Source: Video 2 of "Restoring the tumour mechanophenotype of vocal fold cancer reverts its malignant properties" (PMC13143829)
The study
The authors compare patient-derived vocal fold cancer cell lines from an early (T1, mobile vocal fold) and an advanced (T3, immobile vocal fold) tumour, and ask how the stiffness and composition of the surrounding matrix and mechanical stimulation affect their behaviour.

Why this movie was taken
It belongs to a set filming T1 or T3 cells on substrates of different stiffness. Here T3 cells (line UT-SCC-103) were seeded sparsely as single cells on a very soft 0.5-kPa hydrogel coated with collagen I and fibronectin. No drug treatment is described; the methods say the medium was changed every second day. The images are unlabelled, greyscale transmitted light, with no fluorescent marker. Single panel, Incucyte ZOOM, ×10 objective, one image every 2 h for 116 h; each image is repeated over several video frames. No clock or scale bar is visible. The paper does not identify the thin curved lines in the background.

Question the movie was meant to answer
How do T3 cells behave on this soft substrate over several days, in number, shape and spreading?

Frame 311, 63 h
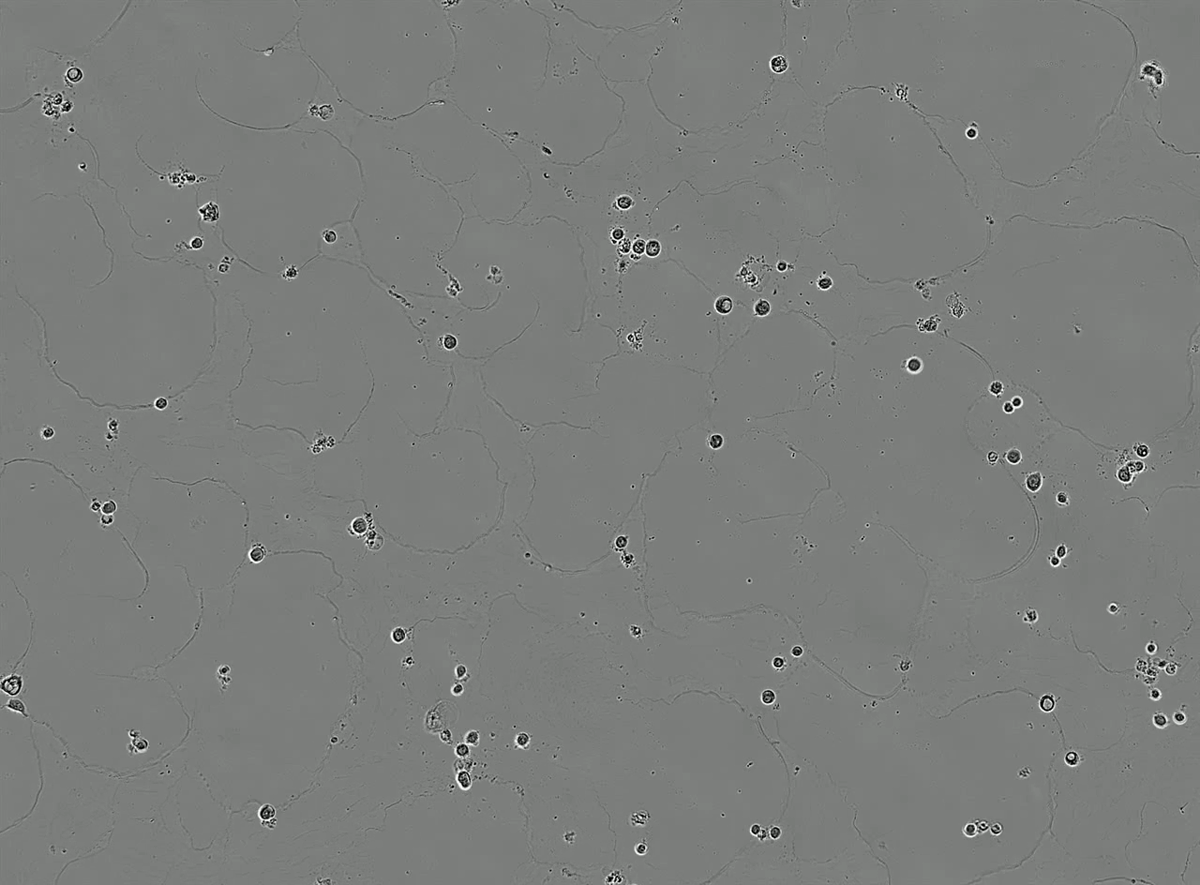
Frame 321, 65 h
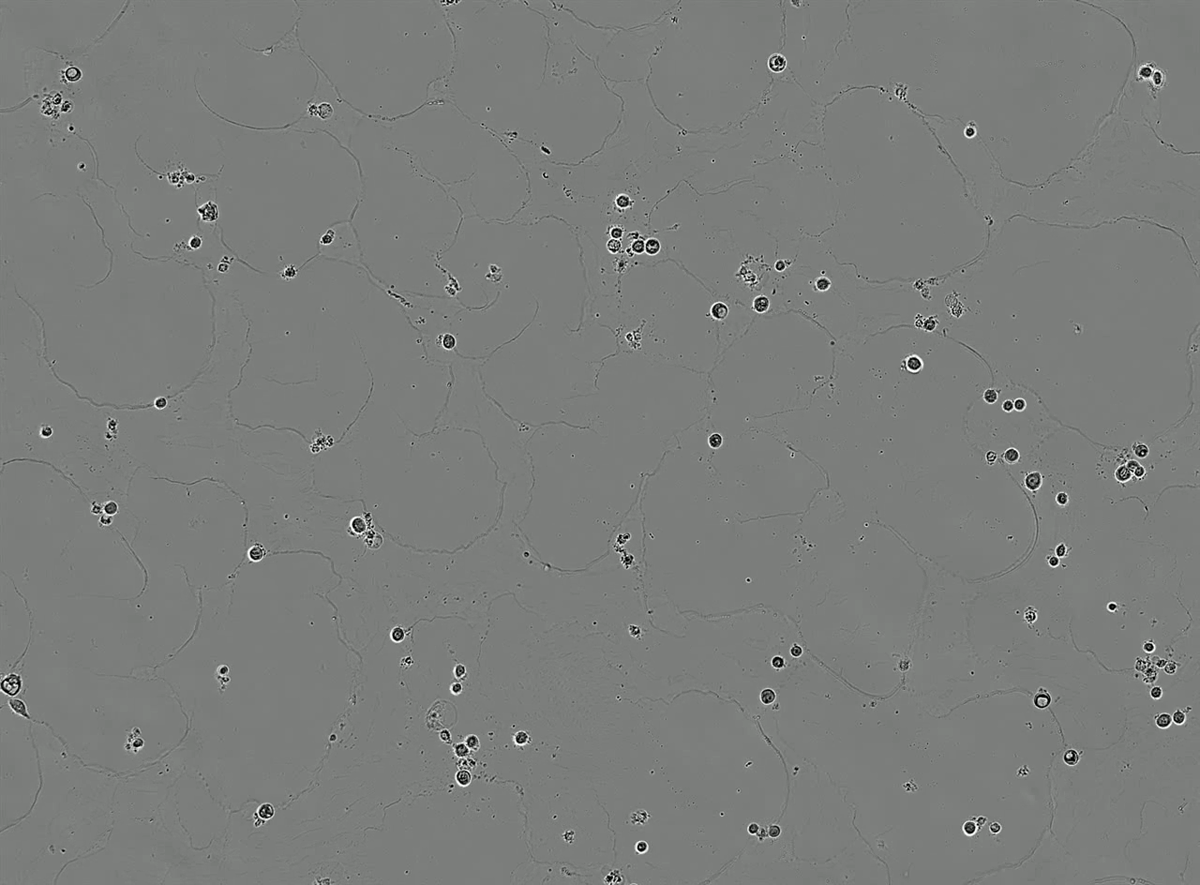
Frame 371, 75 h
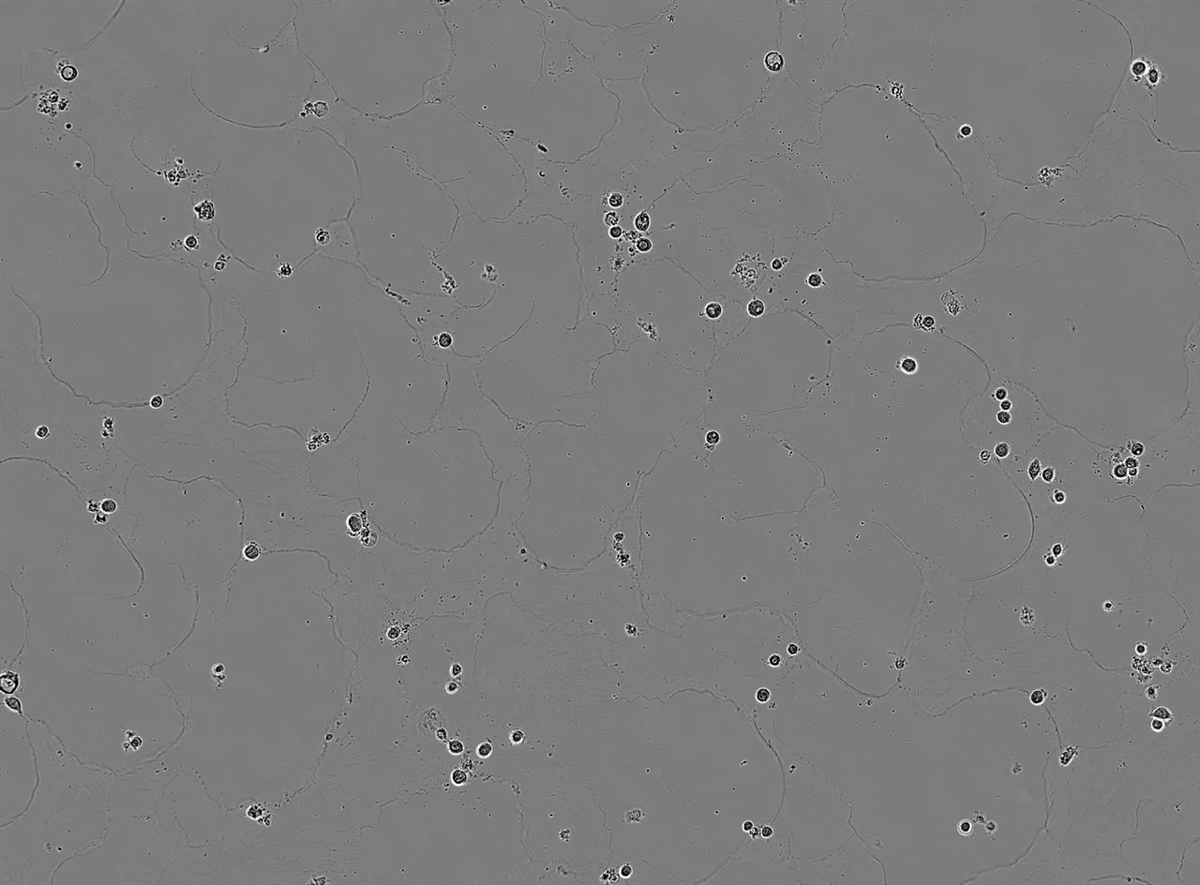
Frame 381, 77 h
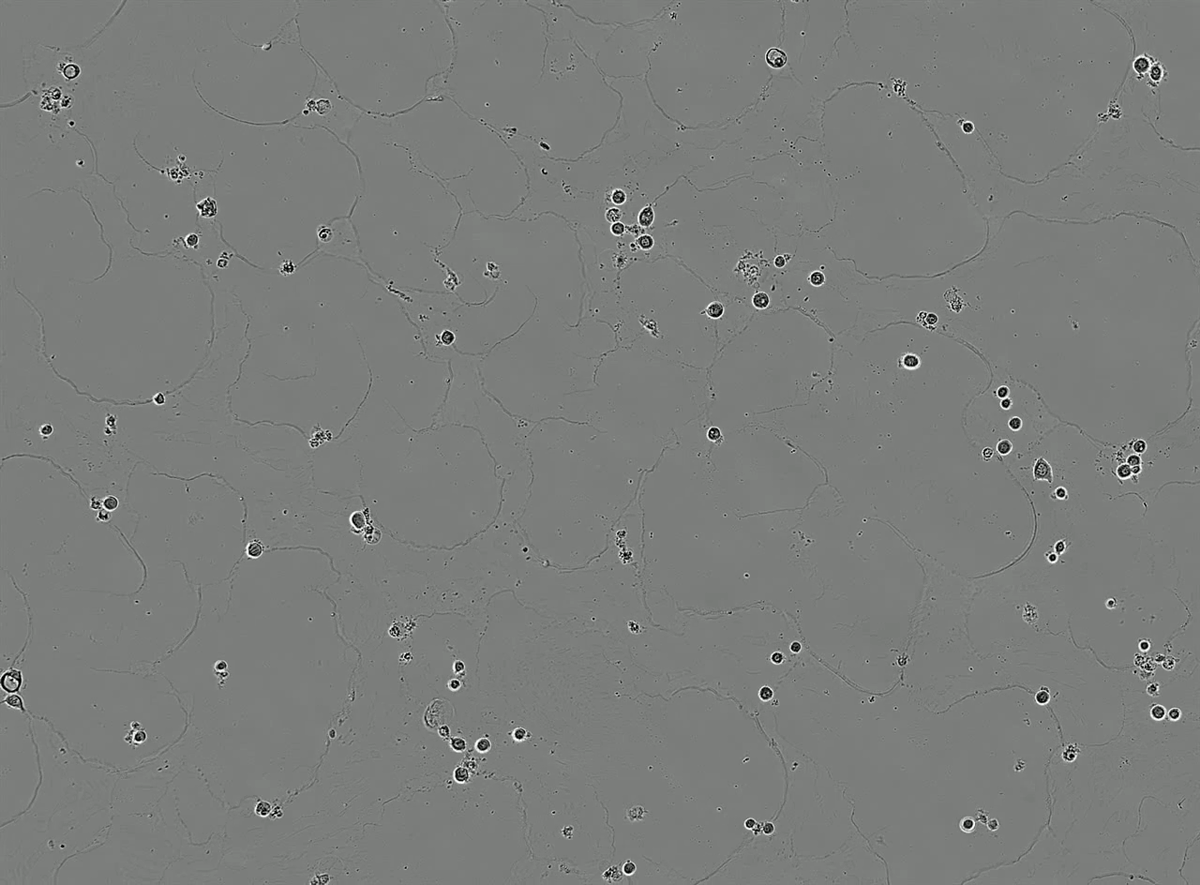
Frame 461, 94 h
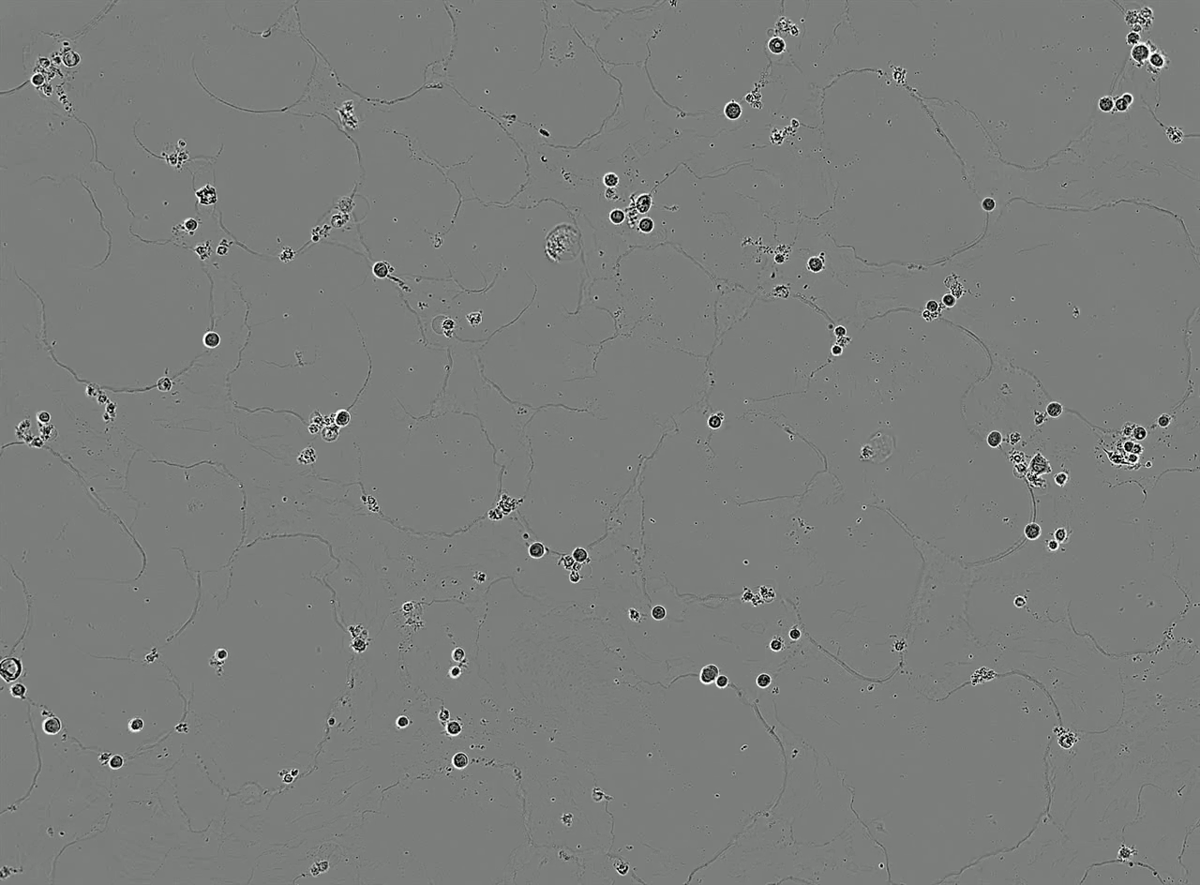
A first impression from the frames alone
The clearest late spreading appears in the single body formed when two probable daughters rejoin. The cell becomes two at 69 h and is still two at 75 h, with one pointed. At 77-79 h one larger, angular, multi-pointed cell occupies the site while nearly all other cells are round. It loses its points by 83-85 h but remains a large knobbly body. If the daughters re-fused or failed abscission, a larger cell with doubled contents may gain enough contractility or membrane to spread briefly even on 0.5 kPa. That would make cell size or ploidy a modifier of the soft-gel response. Soft-gel abscission failure is reported for dermal fibroblasts (PMC4571092), but is not shown for these cells. One daughter spreading over or under the other is equally possible, and this is a single case.

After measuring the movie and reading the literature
Sister cancer cells rejoin into one spreading outline
On a very soft gel one cancer cell divided and its daughters came back together in a single angular outline, but they were already flattening before they joined and the three other lasting rejoined bodies seen in the film stayed mostly round, so the film does not show that joining makes cells spread.

What cannot be settled comes first: there is no nuclear or membrane label, so whether the joined body is one cell or two is untested. No division count was made on stiff gel.

The event itself is real. A round mother divides between 66 and 68 h. Its daughters lie side by side until 74 h, one becoming pointed, and at 76 h one angular outline occupies the site. Corners last to 82 h, fade, and return at 92-94 h. The body stays single to the end of the movie.

The claim that joining or size drives spreading is not supported. The daughters' combined area rose from 269 to 365 px² while they were still two. The joined body then measured 323-399 px² to 94 h. Against my reading, area did grow 24% between 76 and 82 h, ending 9% above the daughters. But most of the gain over the 245-255 px² mother came before the join.

Nor is joining rare here. Of 8 clear divisions found, 6 show a single outline again and 4 stay single: the focal one, (447,340), (214,264) and about (652,213). Only 1 of these 4 is clearly angular. The other three measured 170-220, 183-206 and 222-274 px², the largest with a modest taper. Two unjoined pairs look round. These numbers are too small to compare groups, and in the non-focal cases the daughters were clearly apart in just one image.

I favour a doublet (0.5). A pair near (750,310) shared a pointed outline with a septum at 24-28 h and was two round cells at 30 h. A division at (622,336) formed one pointed outline at 6-8 h and was two again at 10 h. From 80 h the focal body has two compartments divided by a line. Against this, it never comes apart, shows no line at 76-78 h, and the line was not shown to reach the outline. A binucleate cell (0.3) or overlap and cell-in-cell (0.15) therefore remain open.

In the three other movies opened, rejoining was seen in one (T3 on 0.5-kPa Matrigel, 2 of 8 detector hits) and clear angular spreading after it in none.

The source text, Fig. 2, Extended Data Fig. 3 and the supplementary tables show poor growth and small cells on 0.5 kPa but nothing on rejoining. The nearest paper opened reports soft-gel abscission failure in fibroblasts; sibling engulfment is known in carcinoma lines. What is left is a modest lead: count nuclei and membranes in rejoined T3 daughters, filmed every few minutes, on soft and stiff gels.

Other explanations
1. Abscission failure or re-fusion to a binucleate cell, about 0.3. For: smooth single outline at 76-78 h; two nucleus-like compartments; never separates; 4 of 8 divisions stay single; known on soft gel in dermal fibroblasts. Against: reversible look-alikes in the same movie; the line from 80 h. The deciding test (nuclear and membrane label) cannot be run.
2. One daughter over the other, or cell-in-cell, about 0.15. For: a round disc inside an angular cell at 76 h, after one pointed and one rounder daughter at 74 h; sibling engulfment is reported. Against: compartments are similar in size and side by side from 80 h.
3. Joining or doubled size causes spreading (the reader's reading), below 0.1; this is a cause and can hold together with 1 or 2. Against: spreading began before the join; 3 of 4 lasting joined bodies stay mostly round. For: area grew 24% from 76 to 82 h; the (652,213) body reached 274 px² with a modest taper; 2 of 6 rejoined outlines were pointed against 0 of 2 unjoined pairs, too few to mean anything.
4. Artefact or loss of one daughter, about 0.05. Against: neighbours stay in place and area is conserved at 74-76 h.

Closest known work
Nearest: PMC4571092 (opened). Dermal fibroblasts on 1.6-kPa fibronectin gel; about 23% of mitotic cells fail cytokinesis after the bridge forms, scored with stained nuclei. Same: soft gel, visible division, then one body. Differs: normal fibroblasts; mesenchymal stem cells did not fail. Left as new: only that T3 vocal fold carcinoma daughters on 0.5 kPa return to one outline in 6 of 8 divisions seen, lasting in 4, with cell number inside unknown.
PMC5505699 (opened): mitotic entosis in 16HBE, MCF7 and HCT116; daughters can engulf each other. Differs: labelled membranes, 16HBE cells with Cdc42 loss.
PMC8671857 (opened): head-and-neck carcinoma pairs versus single cells; traction no different on soft gel, higher on hard. No divisions or fusion.
PMC3741384 (search abstract only): incomplete cytokinesis without anchorage.
Ploidy and spreading searches: no direct match.

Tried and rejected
Activity-mask areas bridged to a neighbour. Rim fits at f301 and most after f471 jumped to debris. The two-to-one detector fired on debris and passing neighbours. The division detector gave 9 hits in the main movie: one debris clump (511,510) and one crowded, unreadable clump (636,250) were dropped, and it missed (652,213); so 6 of 8 is a count of what was seen, not a rate. The reversal at (1166,657) is weak, as neighbours pass close by at the time. The pair near (750,310) was not proven to be sisters. Body-width ranking returned clumps. Not done: septum-to-outline profile, movie-wide spread-area comparison, division counts on 50 kPa; no tool calls remain.

